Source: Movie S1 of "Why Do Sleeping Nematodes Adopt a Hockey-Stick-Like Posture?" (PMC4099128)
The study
The authors film Caenorhabditis elegans larvae during lethargus, the sleep-like state at the end of each larval stage, just before the old cuticle is shed. In this state bouts of stillness alternate with bouts of motion. They ask how body posture is set up and maintained, and what it might be for, using behavioural recording, calcium imaging of body-wall muscle and a mechanical model.

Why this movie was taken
It is a close, slowed-down view of the behaviour of one fourth-stage larva in lethargus (L4leth). It is a single greyscale transmitted-light panel with no fluorescent marker. The genotype is not stated for this movie (probably wild type). Larvae in the study were filmed in PDMS "artificial dirt" chambers; the regularly spaced hexagons are probably fixed chamber features. Part of the body lies beyond the top edge. Playback is slowed 20 times; the recording frame rate, clock and scale are not given, and nothing is labelled in the frames.

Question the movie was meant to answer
What, if anything, does the body of a larva in lethargus do over a short period, and how do its posture, position and internal appearance compare from beginning to end?

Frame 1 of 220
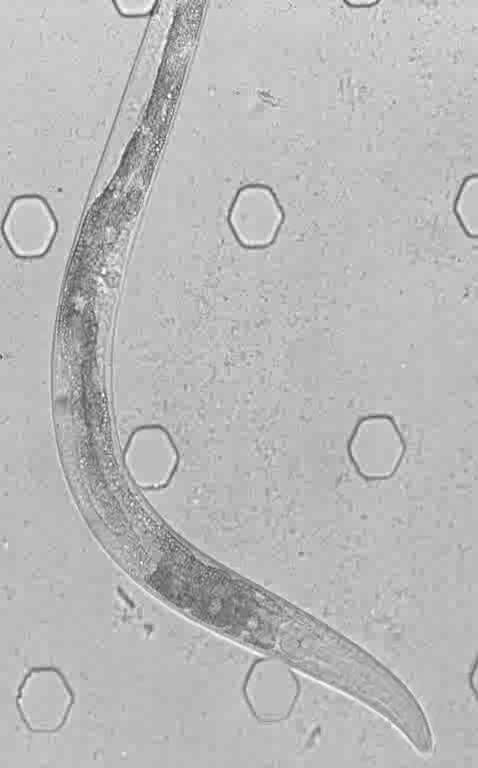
This is a fourth-stage *C. elegans* larva in lethargus, held in a single broad bend through the visible body with a gentler opposite curve toward the tip. This fits the hockey-stick-like posture, though the unseen end could hold another bend.

The animal is a fluid-filled tube under pressure, enclosed by cuticle and four strips of body-wall muscle. When it crawls, motor neurons excite muscle on one side and inhibit the other, sending dorsoventral bends along the body. In lethargus, sleep-promoting neurons suppress this activity intermittently while the epidermis builds a new cuticle beneath the old.

The clear tapered end is probably the head, with the pharynx ahead of the dark, granule-rich intestine. The paler zones beside the gut probably contain gonad. Behind the bend, pale tissue against the concave edge holds a small rounded body at mid-body; this is the best candidate for the developing vulva and uterus, which would make the concave side ventral there, but I hold this loosely. A blurred dark mark inside the convex edge, nearer the head, shows no tie to the cuticle. The concave side lies close to one chamber post, so contact could help support the bend.

One frame cannot distinguish stillness from movement. The test is whether the bend holds, propagates or reverses, and whether gut and gonad change sides, which would reveal rotation about the long axis.

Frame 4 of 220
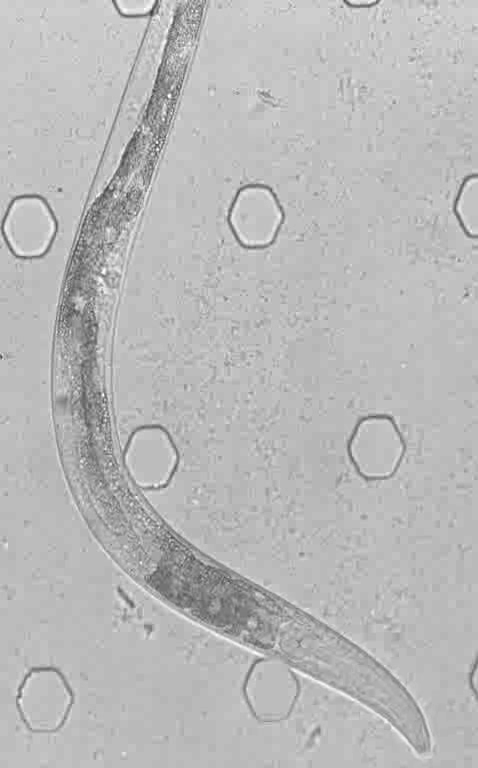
The larva is already flexing its head slowly while its trunk stays still. Over these four frames the tip moves by about 3% of a body width toward the main bend's convex side, deepening the head's existing curve, whereas the chamber posts and the front of the intestine barely move. The main bend neither travels nor reverses, and the gut and gonad keep their sides, so there is no sign of a propulsive wave or of rotation about the long axis.

The anatomy now supports the head assignment more firmly: just ahead of the dark intestine lies a rounded, clear structure with a small dark cross at its centre, which fits the pharynx's terminal bulb and its cuticular grinder. The grinder shows no clear opening or closing. Pharyngeal pumping is known to stop in lethargus (PMC5384828), but this interval is too short to show that it has stopped here.

Low muscle activity, with body elasticity and contact with the posts, could hold the trunk's shape; a brief pause, or steady muscle tone, would look the same over so few frames. The head's drift needs some change in tension there, by contraction on one side or relaxation on the other.

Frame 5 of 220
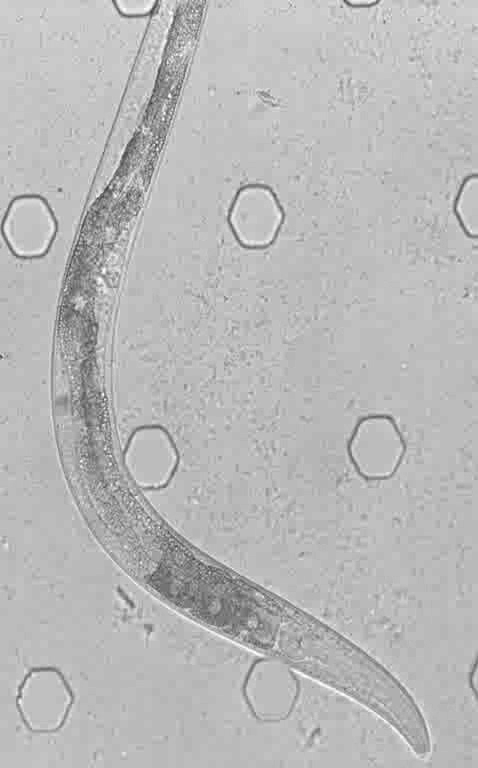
The larva's trunk is at rest while its head keeps creeping. From one frame to the next the tip advances by only about 1% of a body width, but in the same direction and at about the same pace as before, so the slow head flexion has not paused. The main bend and its gap beside the chamber post stay as they were, so no bending wave has entered the visible trunk. The grinder keeps its place against the front of the intestine, showing neither a pumping stroke nor a shift of the pharynx relative to the gut. The gut and the paler tissue beside it keep their sides, so the body has not rolled. The altered grain of the intestine is no more than image compression would give, and I do not read it as granules moving.

The trunk's body-wall muscles are therefore either quiet or holding a constant tone, and one frame of slowed playback cannot separate a true quiescent bout from a gap between movements. A creeping head above a still trunk fits a local change in muscle tension.

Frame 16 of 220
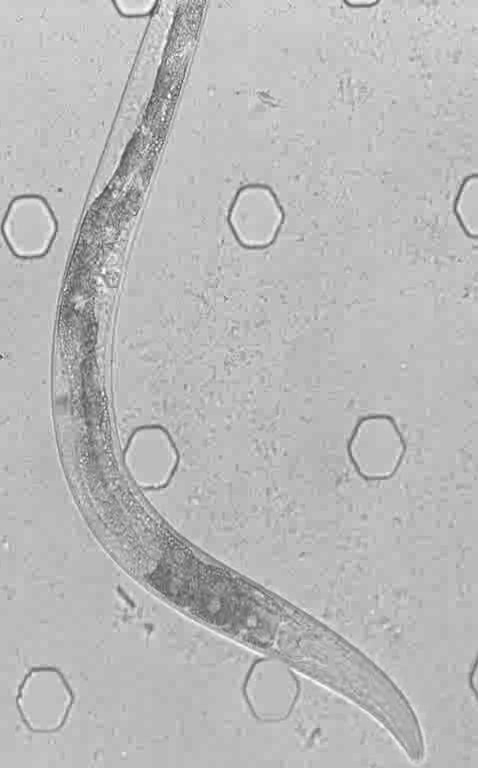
The larva's head is still slowly flexing while the rest of the visible body stays nearly at rest. The tip swings steadily in one direction, by about a tenth of a body width, deepening the head's curve toward the main bend's convex side. The main bend and its gap from the chamber post stay in place, and gut and paler tissue keep their sides, so neither a body wave nor a roll accompanies the flexion.

The head muscles of *C. elegans* are known to be driven by their own motor neurons, and can bend the head without crawling. A slight contraction on the concave side of the head's curve is therefore probable, but relaxation of the opposing muscles could produce the same drift. The front of the intestine moves slightly the opposite way from the tip, as it would if the post touching the body near the pharynx served as a pivot. The grinder shows no convincing pumping stroke. This may be the start of a motion bout or an isolated head movement; spread of the bend backward would favour the first.

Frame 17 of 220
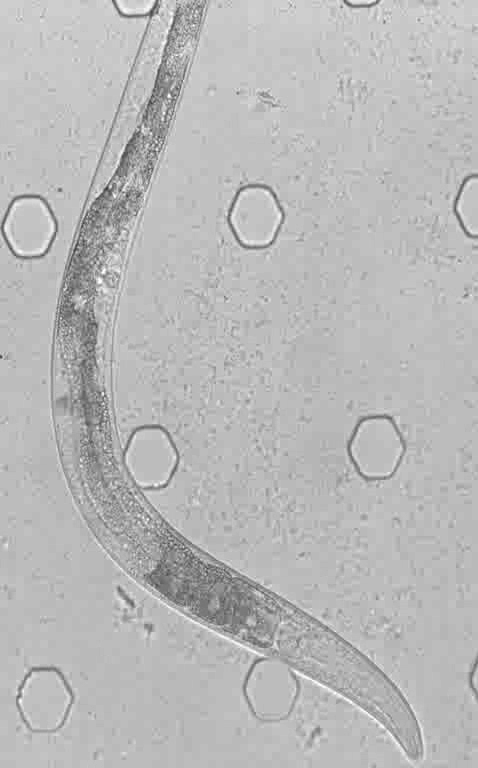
The larva's head is still creeping in this single-frame step, by about 1% of a body width and in the same direction as before, so the slow flexion continues. The curve has not spread backward: the front of the intestine, the main bend and the body's gap from the post on its concave side are all where they were. This neither confirms nor rules out the start of a motion bout, because a body wave could advance too little between neighbouring frames to be seen.

The grinder and the boundary between pharynx and gut also stay in place, giving no sign of a pumping stroke or of the pharynx being pulled forward. The intestine looks smoother in patches, but its outline and pale spots are unmoved, so I take this as compression rather than gut contents shifting. For now, the quiet trunk probably reflects little change in body-wall muscle tension, whether those muscles are relaxed or holding steady tone.

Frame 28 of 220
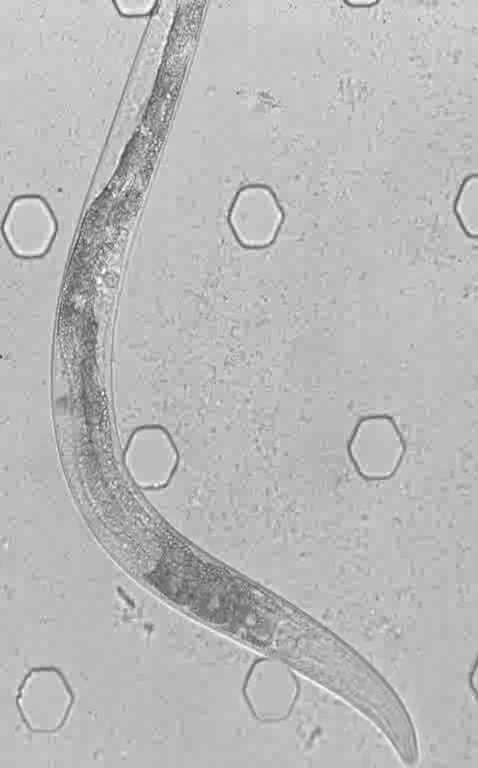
The larva is continuing the slow head flexion, with the tip moving by a little less than a tenth of a body width toward the main bend's convex side and without reversing. The flexion remains in front of the pharynx–intestine boundary: the terminal bulb and the main bend nearly hold their places, and the trunk farther back drifts only slightly toward the same side.

This restriction suggests that the head's motor circuit is changing muscle tension locally while the trunk muscles stay nearly quiet or keep a constant tone. Bending without forward travel makes an isolated head movement somewhat more likely than crawling, although a wave could still follow. The post touching the body near the terminal bulb may help confine the flexion, since the front of the gut again moves slightly the other way. The smooth drift also fits slow relaxation of the opposing muscles. The grinder shows no convincing stroke, and gut and paler tissue keep their sides, so the trunk has not visibly rolled.

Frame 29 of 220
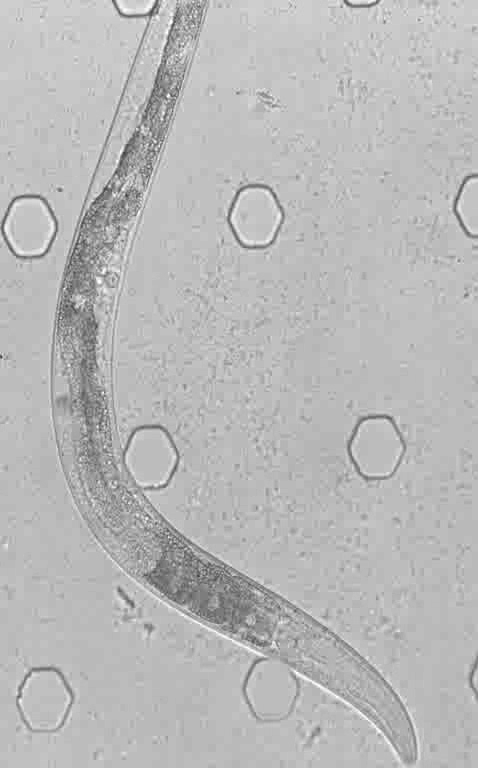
The larva's head is probably still flexing slowly while its trunk rests. The tip lies marginally further toward the main bend's convex side, in the same direction as before. The step is too small to stand alone as evidence, but it fits continuing drift and shows no reversal. The front of the intestine and the main bend hold their places, so the flexion has not spread backward as a body wave, and the gut and paler tissue show no roll.

This still suggests a local change in head-muscle tension, either weak contraction on the concave side of the head's curve or relaxation opposite it, with little change in trunk muscle tension. The grain of the intestine and terminal bulb has changed, but their boundary has not shifted; this is probably compression, and it leaves the grinder too indistinct to judge pumping in this step.

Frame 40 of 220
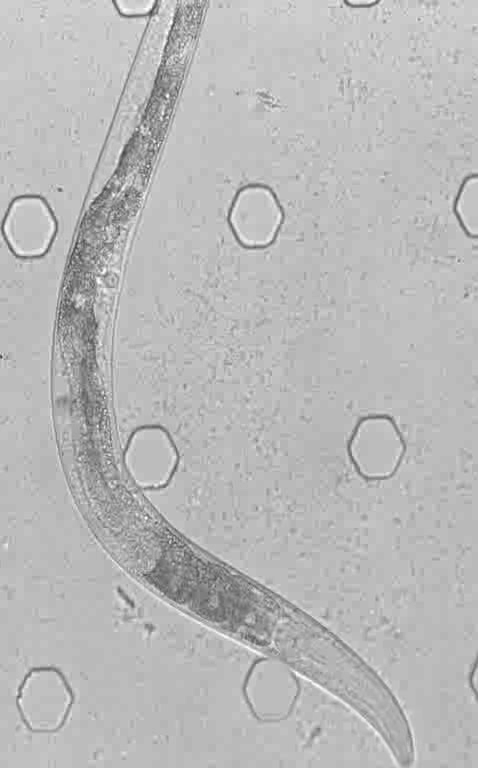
The larva is still flexing its head while its trunk stays nearly at rest. The tip moves by small steps, without pause or reversal, toward the main bend's convex side, but the pace has fallen to roughly two thirds of what it was. The pharynx–intestine boundary, the main bend and the gap beside its post nearly hold their places, so no body wave has formed and the pharynx is not being pulled away from the gut. Gut and paler tissue keep their sides. Inside the bend some tissue lies very slightly closer to the convex edge than before, a shift too small to call a roll.

Head and neck muscles are therefore probably changing tension unequally on the two sides, while trunk tension stays nearly constant. The slowing would suit a bend approaching balance with the stiffness of the body, but a smooth drift fits active contraction and passive relaxation equally well. With playback slowed 20 times and no clock, its real speed is unknown. The short real interval also makes the absence of a pumping stroke weak evidence.

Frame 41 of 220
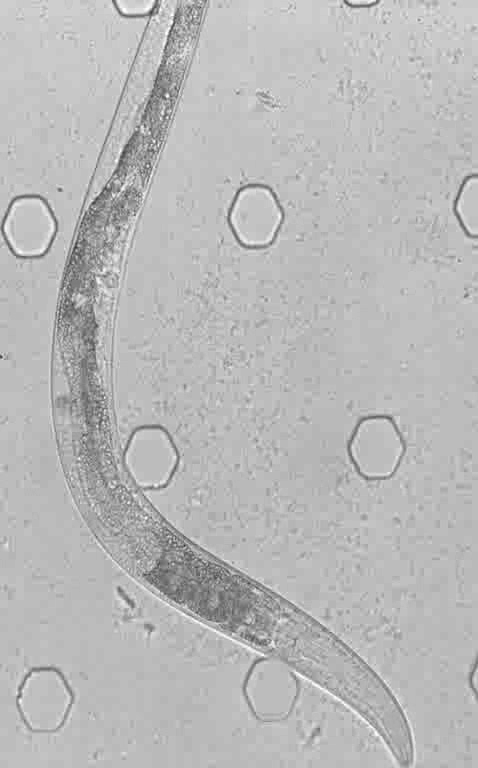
The larva shows no resolvable movement in this single-frame step: the head keeps the flexion it had reached, and the trunk stays at rest. Given the head's slow pace so far, this does not mean the flexion has ended.

The trunk behind the main bend gives a useful check. There the intestine is displaced toward one body wall and then the other by the paler tissue, probably gonad. Those crossings, the pale gap in the gut and a small rounded body in the tissue beside it all stay in register with the cuticle. The organs are therefore not sliding inside the body wall, as they might if trunk muscles were squeezing the body cavity, and the trunk is not rolling. The gut's grain looks sharper, but without displaced landmarks this is probably compression, not granule motion. Quiet muscle and steady tone both remain possible.

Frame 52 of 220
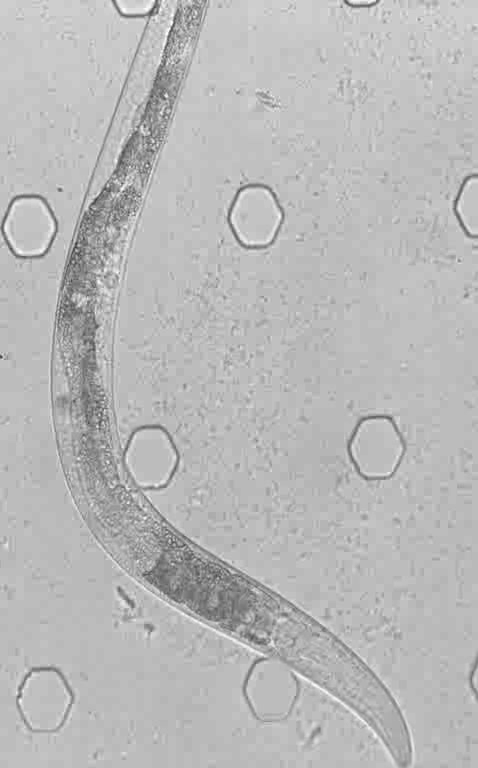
The larva is still deepening its head bend, but very slowly, at about half the pace of the interval before. Its tip ends marginally further toward the main bend's convex side, with no reversal, while the main bend and the body's spacing from the posts hold. Because no bending wave has followed into the trunk, a local change in head and neck muscle tension remains more likely than the start of crawling.

Inside the trunk the first hint of turning appears. At the main bend, internal boundaries creep toward the convex edge by about 2% of a body width while the cuticle stays put. Farther back, level with the small rounded body, the edge between gut and pale tissue creeps about as far the other way, toward the concave edge. Sliding organs could do this, but opposite creep at two levels without lengthwise movement fits a slow start of rotation about the long axis better. The gut's crossings between the body walls and its pale gap keep their levels along the body, and the changed grain is compression. If this is a roll, trunk muscles are no longer wholly idle, though their activity cannot be read from shape alone.

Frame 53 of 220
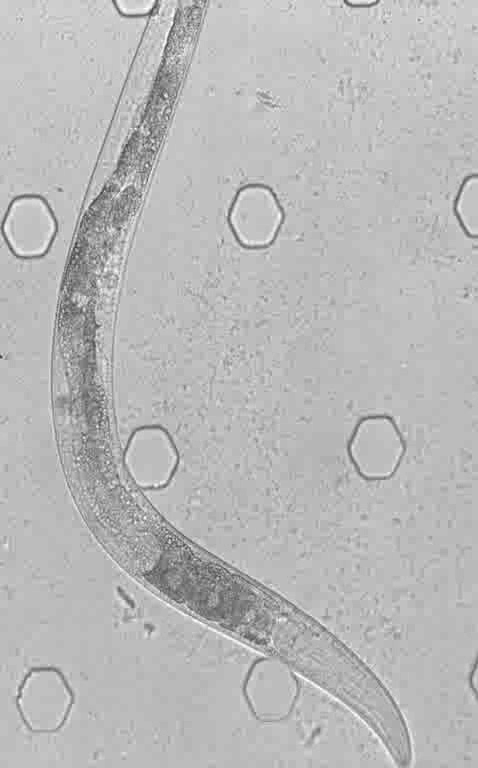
The larva shows no resolvable movement in this step: the head keeps its bend and the trunk stays at rest. Given how slowly the head has been drifting, this does not mean the flexion has stopped.

Behind the main bend, individual bright granules and a pale slit where the gut crosses the body stand out more clearly. The granules are probably the fat and lysosome-related stores of the intestinal cells, and the slit may be part of the gut lumen or a boundary between cells. The empty background changes texture at the same moment, so the sharper grain is compression rather than granules moving or the lumen opening. The gut's outline and pale gap keep their places against the cuticle, giving no sign of a squeeze by the body-wall muscles or of a roll. Over so short a step, relaxed muscle and steady tone remain indistinguishable.

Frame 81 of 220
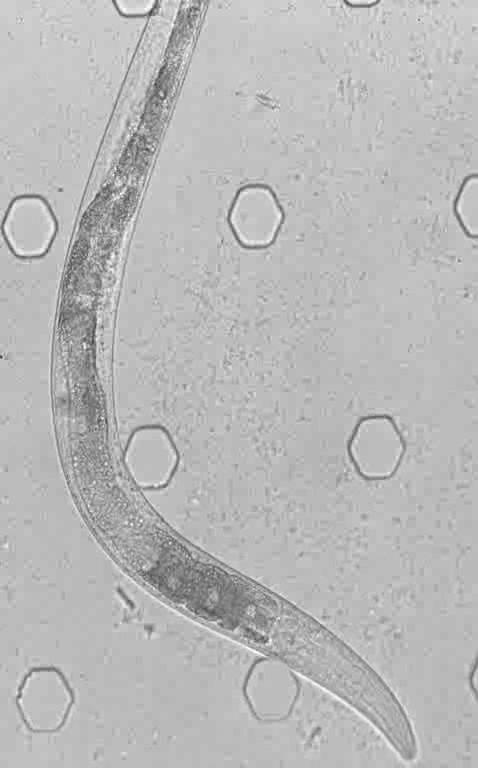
The larva is now probably rolling about its long axis, although its main bend stays almost fixed. The slow internal creep speeds up from roughly frame 67. At the main bend, granular bands and the edge of the presumed gonad arm move toward the convex side while the cuticle barely moves. Behind the bend, the gut spreads toward the concave edge, and the pale tissue there narrows while the small rounded body within it blurs. Near the head, the pale rounded end of tissue beside the intestine becomes less distinct, while round spots in the gut, perhaps intestinal nuclei, stand out. The posts stay equally sharp, so refocusing is unlikely. Sliding of gut and gonad remains possible, but opposite movement at different levels favours a roll.

The head also reverses: its flexion comes to a standstill near frame 62, and from about frame 66 the tip eases back from the main bend's convex side, as the roll gathers pace. If the body is turning through a stationary bend, different muscle strips must shorten and lengthen in turn, so the trunk may not be mechanically idle. Unequal muscle tension around the circumference could supply the torque, with the chamber keeping the bend flat. In sleeping larvae, sublateral motor neurons that reach the four muscle quadrants separately are known to be needed for such turns (PMC5384828).

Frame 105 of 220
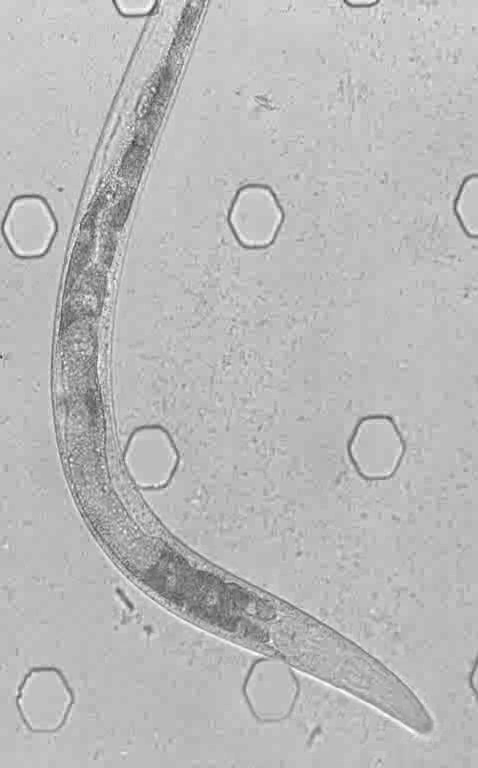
The larva is continuing its roll about the long axis, with little change in the main bend. At the bend, granular bands cross the body from the concave toward the convex side, and from about frame 95 a fainter line in the same place starts moving the opposite way. Near and far faces of a turning tube should move in opposite directions, so this is better evidence for rotation than any single change of profile. Behind the bend the change is clearest from about frame 97: the gut breaks into separate lobes around a pale, branching gap, rounded pale profiles appear, and a fine line runs along the clear strip beside the distant gut. The pale patch crossing the gut keeps its level along the body, which argues against organs being squeezed lengthwise.

The pale tissue against the concave edge, the likeliest site of vulva and uterus, thins as the gut moves over that side. The pale, nucleus-like spots near the head move much less, although the gut's front end becomes more clearly two-lobed, so the roll may be uneven, with some twist along the trunk.

Meanwhile the head unbends steadily away from the main bend's convex side. Shifting tension among the four muscle strips could drive both motions while preserving the bend; elastic recoil may help straighten the head. No crawling wave is visible.

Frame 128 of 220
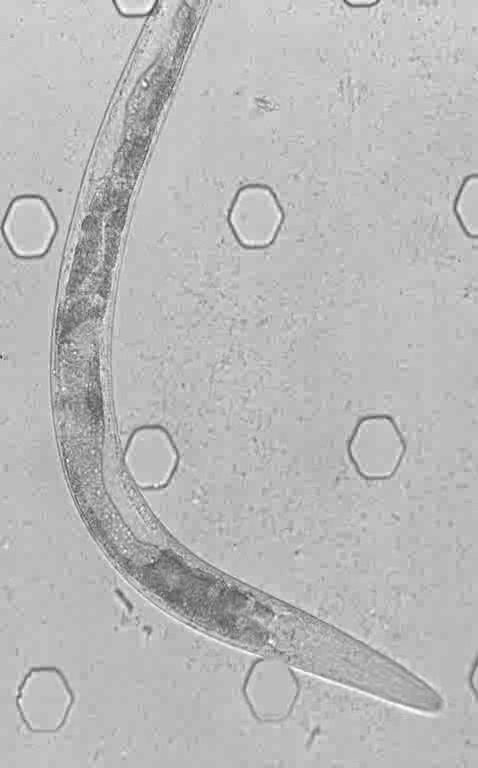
The larva is still rolling about its long axis inside a main bend that barely moves. On the concave side of that bend, a pale band gradually opens between gut and body wall, with a rounded end beside the dark anterior intestine; this is probably a gonad arm coming into profile. Granular bands keep crossing toward the convex side, by about 6% of a body width every dozen frames, while a line behind them moves the other way. Near and far faces therefore slide past each other, as in rotation, and the structures keep roughly their level along the body, unlike squeezed organs.

In the trunk behind the bend, paler tissue with a small bright body gains a clear border along the convex side, and the rounded pale profiles within the gut give way to a continuous cleft. Level with the earlier rounded body, the pale tissue has nearly gone from the concave edge and a pale strip opens at the convex edge, so the presumed vulval region is probably changing sides. Near the head, the nucleus-like gut spots fade, so the roll probably reaches there too. The trunk behind the bend also bows slowly toward the convex side.

The head unbends steadily, slightly more slowly late on, and is now nearly straight. Elastic recoil could contribute, but the roll suggests unequal muscle activity around the body. No crawling wave appears.

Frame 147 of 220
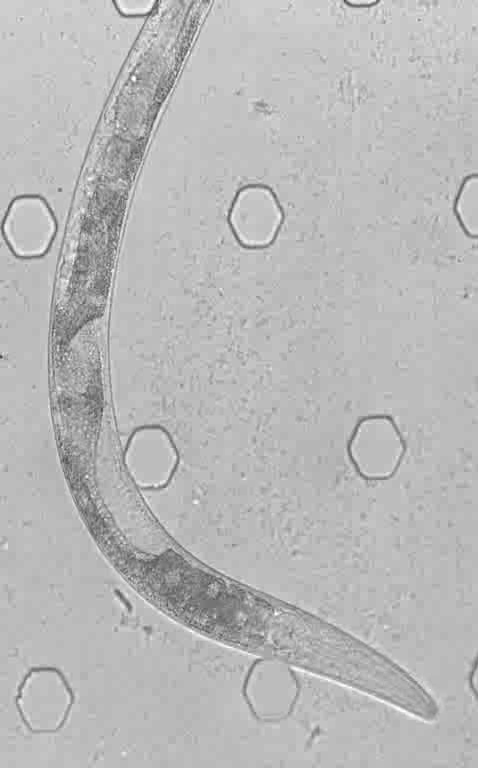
The larva is still rolling inside an almost stationary main bend. The presumed gonad arm along the concave side broadens while the gut beside it is pressed toward the convex wall. Behind the bend the arrangement is opposite: pale tissue widens, the clear strip on the convex side fills with granular texture, and dark gut narrows against the concave wall. The cleft in the gut fades by about frame 141. Pale spots, probably nuclei, return in the anterior gut, so the roll reaches there too.

In hermaphrodites, the anterior gonad arm is known to lie right of the gut and the posterior arm left (PMC5104504). If this larva is one, pale tissue on opposite sides ahead of and behind mid-body suggests that it is passing through a view nearer its dorsal or ventral face. Level with the small rounded body that earlier lay against the concave edge, pale tissue now widens along the convex edge instead, which fits a ventral side carried across the body. The trunk behind the bend continues to bow toward the convex side.

The head stops unbending, then from about frame 137 curves again toward the main bend's convex side. That reversal argues against elastic recoil alone and suggests renewed, uneven head-muscle tension. No crawling wave follows.

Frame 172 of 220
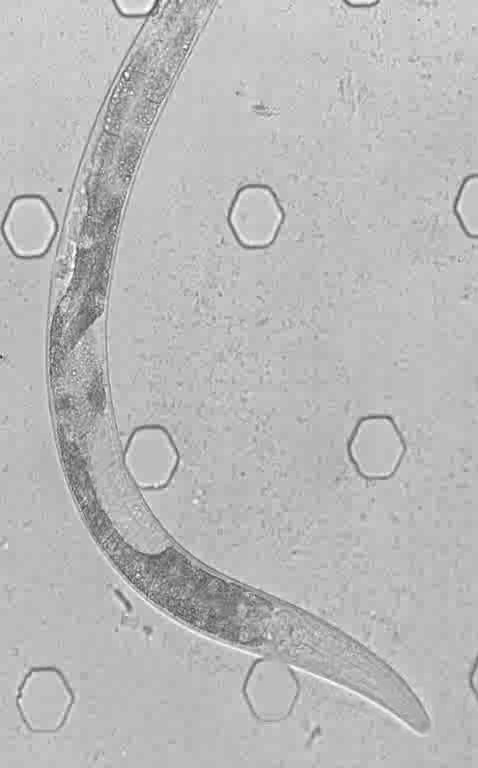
The larva is still turning about its long axis within a nearly fixed main bend, now most clearly in the trunk behind it. There the pale tissue, probably gonad, loses its profile as granular gut spreads gradually back across the body, with bright granules lining its convex edge. Granular bands at mid-body keep moving from the concave toward the convex side without reversing, so this is further turning rather than a partial return. The convex strip clears again, and from about frame 159 a small pale, lobed structure sharpens beside it. It lies level with the rounded body first seen against the opposite edge, so it is probably vulval or uterine tissue carried across by the roll.

Ahead of the bend, the presumed gonad arm keeps its rounded end and stays on the concave side, while the gut's pale, nucleus-like spots fade. The smaller change there suggests twist along the trunk, as unequal tension among the muscle strips could produce. The trunk behind the bend has bowed toward the convex side by about a third of a body width since the start.

The head keeps curving steadily toward the main bend's convex side, which strengthens the case for renewed neuromuscular activity. The bend does not travel backward, so this is motion without crawling.

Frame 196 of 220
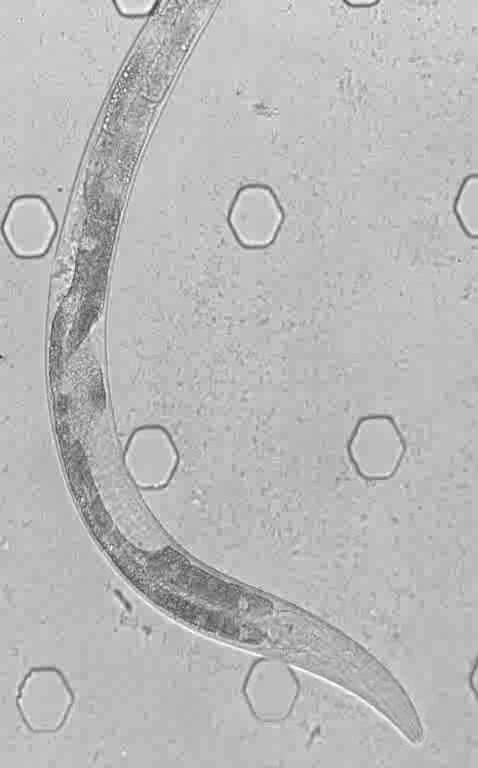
The larva is still turning about its long axis within a nearly stationary main bend, and the change is now clearest in the anterior gut. From about frame 184 the dark intestine behind the pharynx resolves into two parallel lobes with a paler line between them, each with a pale, nucleus-like spot near its front end. In *C. elegans* most of the intestine is built from paired cells around a central lumen, so rotation has probably brought one pair side by side, with the lumen between. The presumed gonad arm keeps its rounded end, so the gut is not sliding lengthwise.

At mid-body the gut crossing narrows to a sharper, split wedge, and the lobed structure now meets the cuticle at the convex edge, as a vulva seen near profile would. Granular bands there still creep toward the convex side, but more slowly late in the interval.

The head curves steadily further toward the main bend's convex side, probably by sustained unequal muscle tension. No bend travels backward, so roll and head flexion continue without crawling.

